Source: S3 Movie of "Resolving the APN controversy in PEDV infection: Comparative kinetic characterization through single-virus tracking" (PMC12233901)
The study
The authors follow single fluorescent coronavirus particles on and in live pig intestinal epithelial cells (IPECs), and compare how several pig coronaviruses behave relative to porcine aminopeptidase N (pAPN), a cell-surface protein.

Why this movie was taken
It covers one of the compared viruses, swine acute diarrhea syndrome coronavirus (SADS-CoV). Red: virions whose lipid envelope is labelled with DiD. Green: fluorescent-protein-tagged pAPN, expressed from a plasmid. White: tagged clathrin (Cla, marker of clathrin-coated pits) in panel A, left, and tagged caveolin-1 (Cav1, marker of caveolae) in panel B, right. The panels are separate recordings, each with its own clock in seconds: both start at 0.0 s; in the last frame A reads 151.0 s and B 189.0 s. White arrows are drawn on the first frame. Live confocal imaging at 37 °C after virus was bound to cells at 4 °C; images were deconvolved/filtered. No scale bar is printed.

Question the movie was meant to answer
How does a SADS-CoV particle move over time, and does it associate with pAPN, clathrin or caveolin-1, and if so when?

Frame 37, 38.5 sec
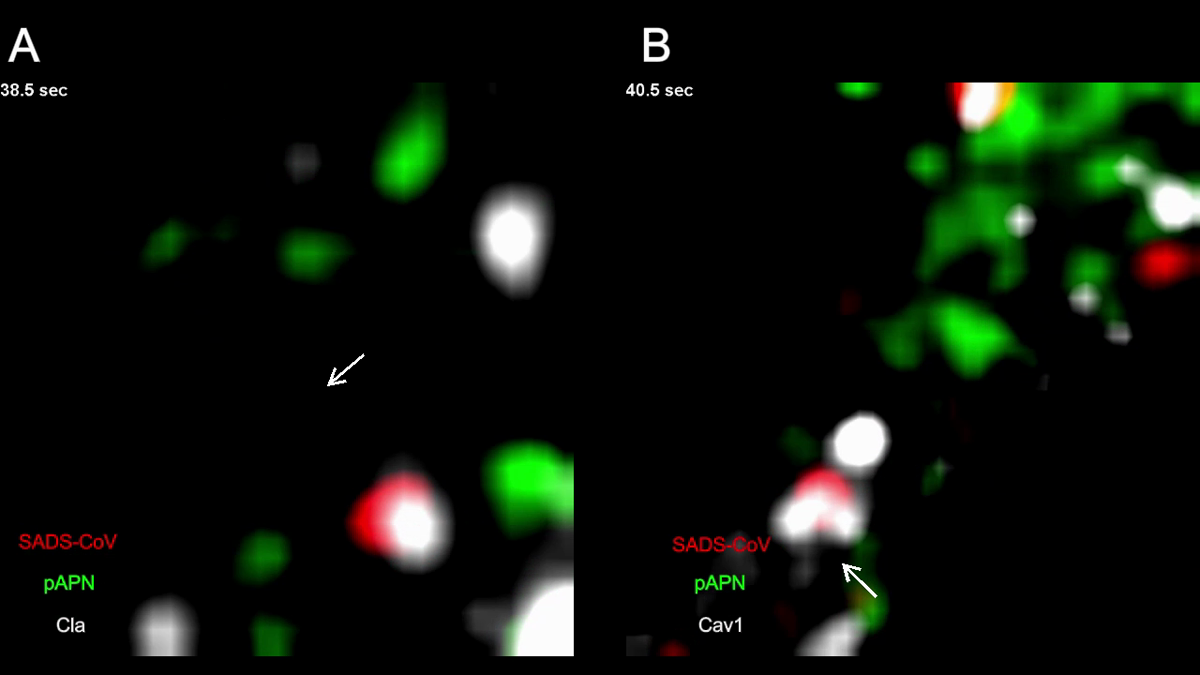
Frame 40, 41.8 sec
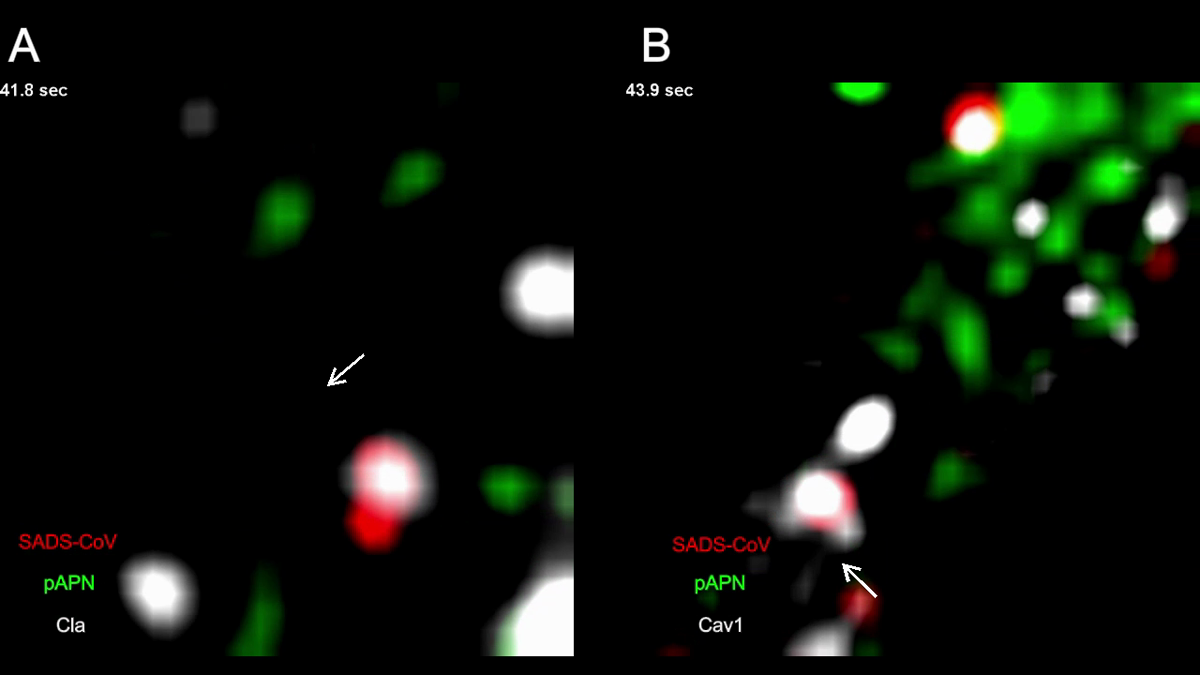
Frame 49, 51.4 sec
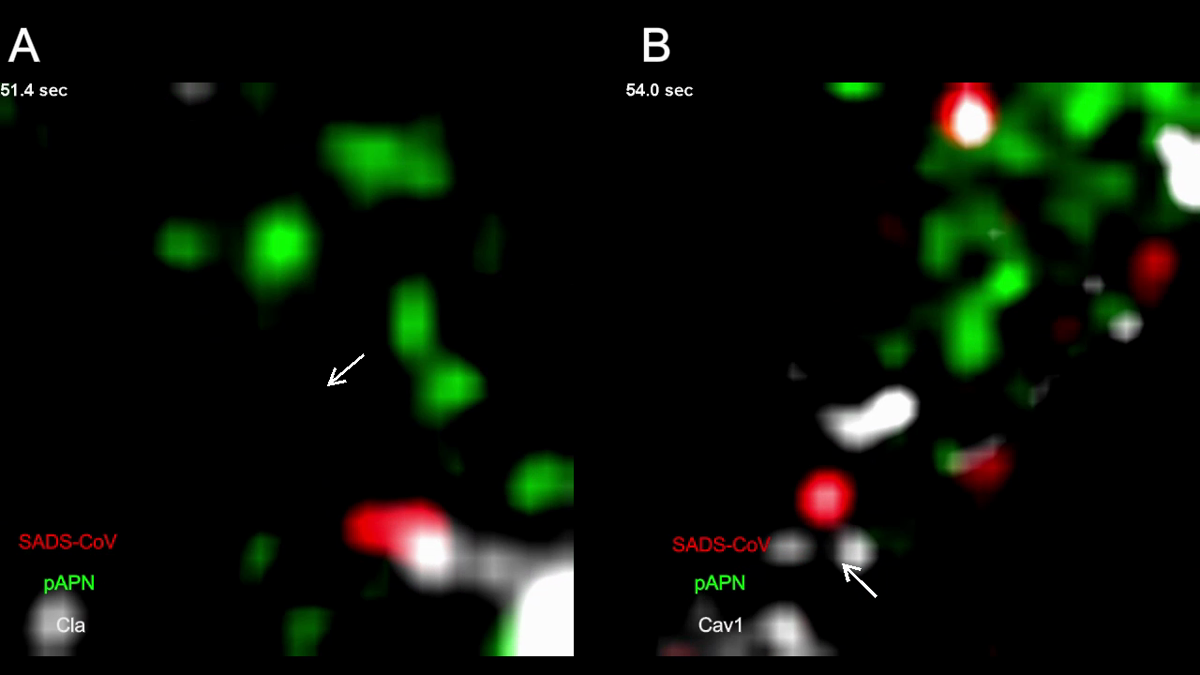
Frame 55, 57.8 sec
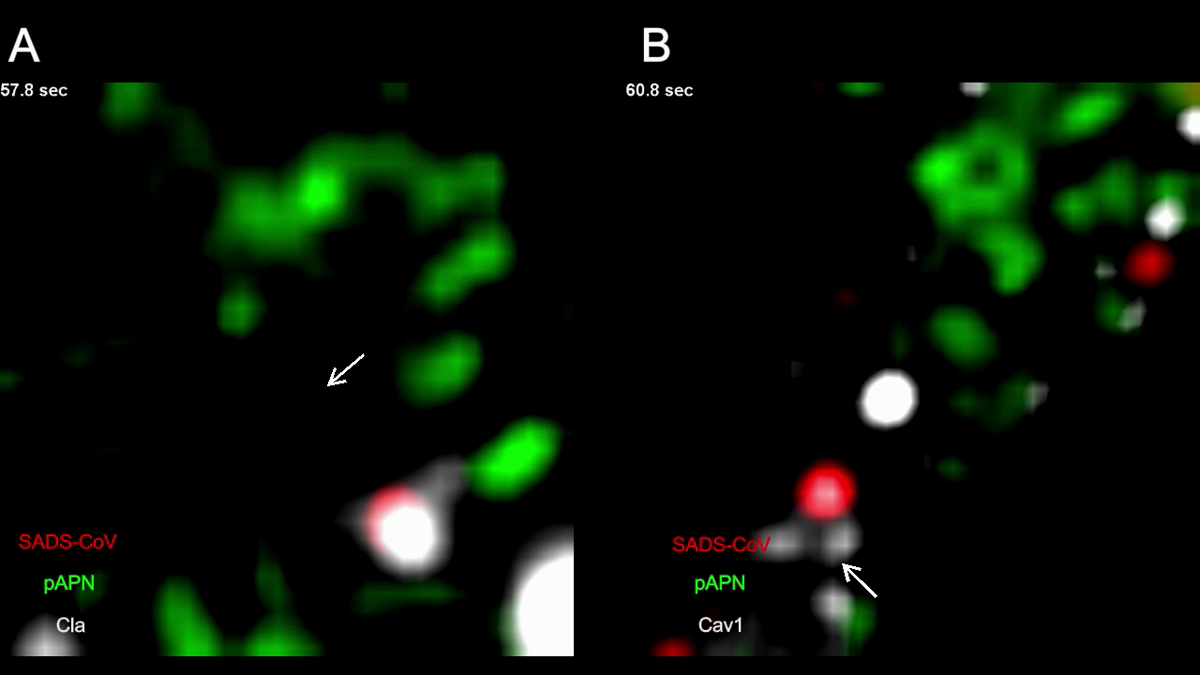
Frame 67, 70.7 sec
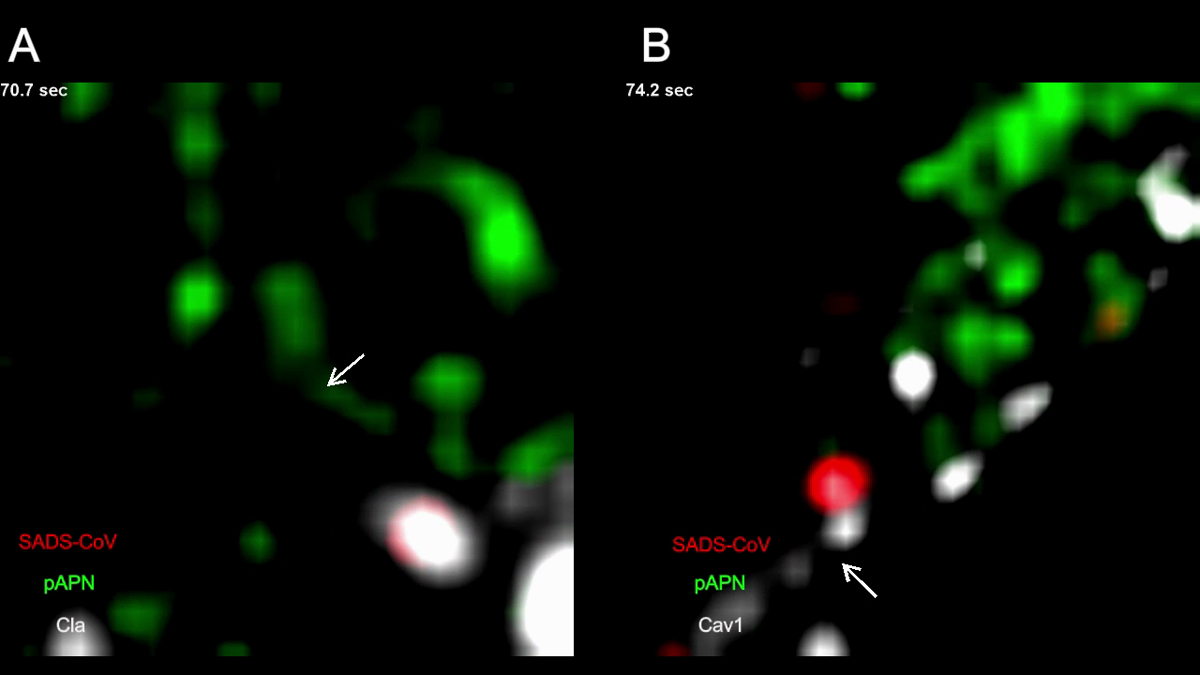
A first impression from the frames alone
The released virion seems to retrace the path an earlier Cav1 carrier took into the pAPN network. Seen: the large Cav1 structure that touches the held virion's cluster at 40.5-47.2 s later drifts away (60.8-81.0 s), lingers at the pAPN margin (94.5-121.5 s), then moves deeper as one of the Cav1 spots among pAPN (128.2-138.4 s). After 148.5 s the virion leaves in the same direction and passes through nearly the same sites (162.0-175.5 s), several times faster. The notes treat this Cav1 structure only as a passing neighbour. Inference: both may use one cytoskeletal track or membrane corridor from a Cav1-rich peripheral site to an internal compartment, with the Cav1 carrier going first. The alternative is that cell geometry allows only one inward direction. Cav1 identity is less certain after about 124 s, because several similar spots are present.

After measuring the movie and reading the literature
Virus follows a caveolin spot's earlier path
In one recording, a virus particle leaving the cell edge moved inward along almost the same line that one bright caveolin spot had taken about 40 seconds earlier, but a single overlap in a narrow region does not show that the two shared a track.

The tests that would settle cause cannot be run here: there is no labelled filament, no drug, no depth, and only one such exit. What follows concerns one virion and one Cav1 carrier.

A SADS-CoV particle is held at a Cav1-rich spot on the cell margin and then runs into pAPN-rich cytoplasm. A large Cav1 structure had gone that way before. It sits beside the held virion at 40-47 s, creeps inward at about 0.04 µm/s, lingers at the pAPN edge, then runs between 125 and 135 s at 0.13-0.25 µm/s. The virion sets off at 148.5 s. From 165.4 to 175.5 s its four positions lie 1.7-3.2 px (under 0.05 µm) from the carrier's line, about 37-40 s behind it. Drift does not explain it. The virion outpaces the carrier's creep, but not clearly its run.

Several measurements weaken the reading. The outer parts of the paths differ by up to 92 px. The carrier track needs one 67 px link: automatic linking gives 0 of 5 matching inward tracks if that step is refused and 1 of 11 if allowed. By eye the link is good, as no other bright spot competes. Every part of the exit path had held Cav1 before (4.4% of random placements do so), but mean occupancy is ordinary, p 0.16. A straight-line null gives 8.5% for a narrow corridor and 2.7% for a wide one, before correcting for choosing the carrier. None of 5 other exits, only two with Cav1, retraces in this way. The carrier shrinks in its run while the virion stays bright, which may mean different depths. In favour, a second Cav1 carrier took a line about 1 µm aside, so other routes exist.

I favour a common inward route imposed by cell shape (about 75%) over one shared filament (about 15%).

The source paper partly displays this: the S5F kymograph shows the slow carrier as a bright line on the virion's axis, ending before the virion leaves, without comment in the passages read. Fig 5 and S7 show SADS-CoV events without Cav1. The nearest opened paper tracks PEDV along labelled microtubules (PMC7872075), and Cav1 vesicles moving at 0.18 µm/s are published (PMC7650580). What is left as new is the overlap in one event. A useful test is many exits in 3D with labelled microtubules, with and without nocodazole.

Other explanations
1. One shared cytoskeletal track, carrier first, virion vesicle second: about 15%. For: close inner agreement, similar headings and run speeds; PEDV moves on labelled microtubules in Vero cells. Against: no filament label, n = 1, not repeated in 5 other exits, match lost if the 67 px link is refused, no depth information.

2. Shared membrane channel or compartment: about 5%. For: both end among pAPN. Against: no fusion is seen, Cav1 on the virion is 1-4 of 255 at the end, and the virion continues to (405,75) while late Cav1 spots sit near (384-403, 90-130).

3. Broken identity (running spot is not the lingering spot): about 5%. For: 67 px jump, saturation, 50 px linking breaks there. Against: no other bright candidate at that step. Even then the running spot's own line still matches the virion's.

4. Drift or frame artefact: under 1%. An abrupt Cav1 change at 6.8-10.1 s (frame correlation 0.15) precedes this window; because the carrier first appears there, its origin is unknown.

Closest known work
Nearest opened: PMC7872075. PEDV on labelled microtubules with dynein and kinesin-1 in Vero cells, including bidirectional runs on one microtubule. Same: coronavirus transport along linear tracks. Different: track is labelled, no Cav1 carrier going first. Left as new: only that one SADS-CoV exit overlies the earlier path of one separate Cav1 carrier.

PMC8092227 (opened): same kind of assay for PEDV; binding then moving stages; Cav1 does not fall on CavME entry. No second carrier's path in passages read.

PMC7650580 (opened): Cav1 vesicles average about 0.18 µm/s in U2OS, and it cites microtubule and actin links. Same: speed of the carrier run. Different: no virus.

PMC9249351 (search opening only): caveolae-associated SADS-CoV entry promoted by bile acids.

PMC2749942 (search opening only): kinesin-1 prefers a subset of microtubules.

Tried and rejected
Stage drift (rejected). Second Cav1 carrier as precursor (84 px away). 'Several times faster' as a general statement (not so for the run). Prior-occupancy test on five other exits: coverage 0.12-0.86, none exceptional, though the same test flags the main event by coverage, not by mean occupancy. Automatic linking: 0 of 5 inward tracks match at 50 px, 1 of 11 at 75 px. One script failed and was rerun. Seven searches returned no paper, in titles and openings, on a virion following an earlier caveolin carrier's path.

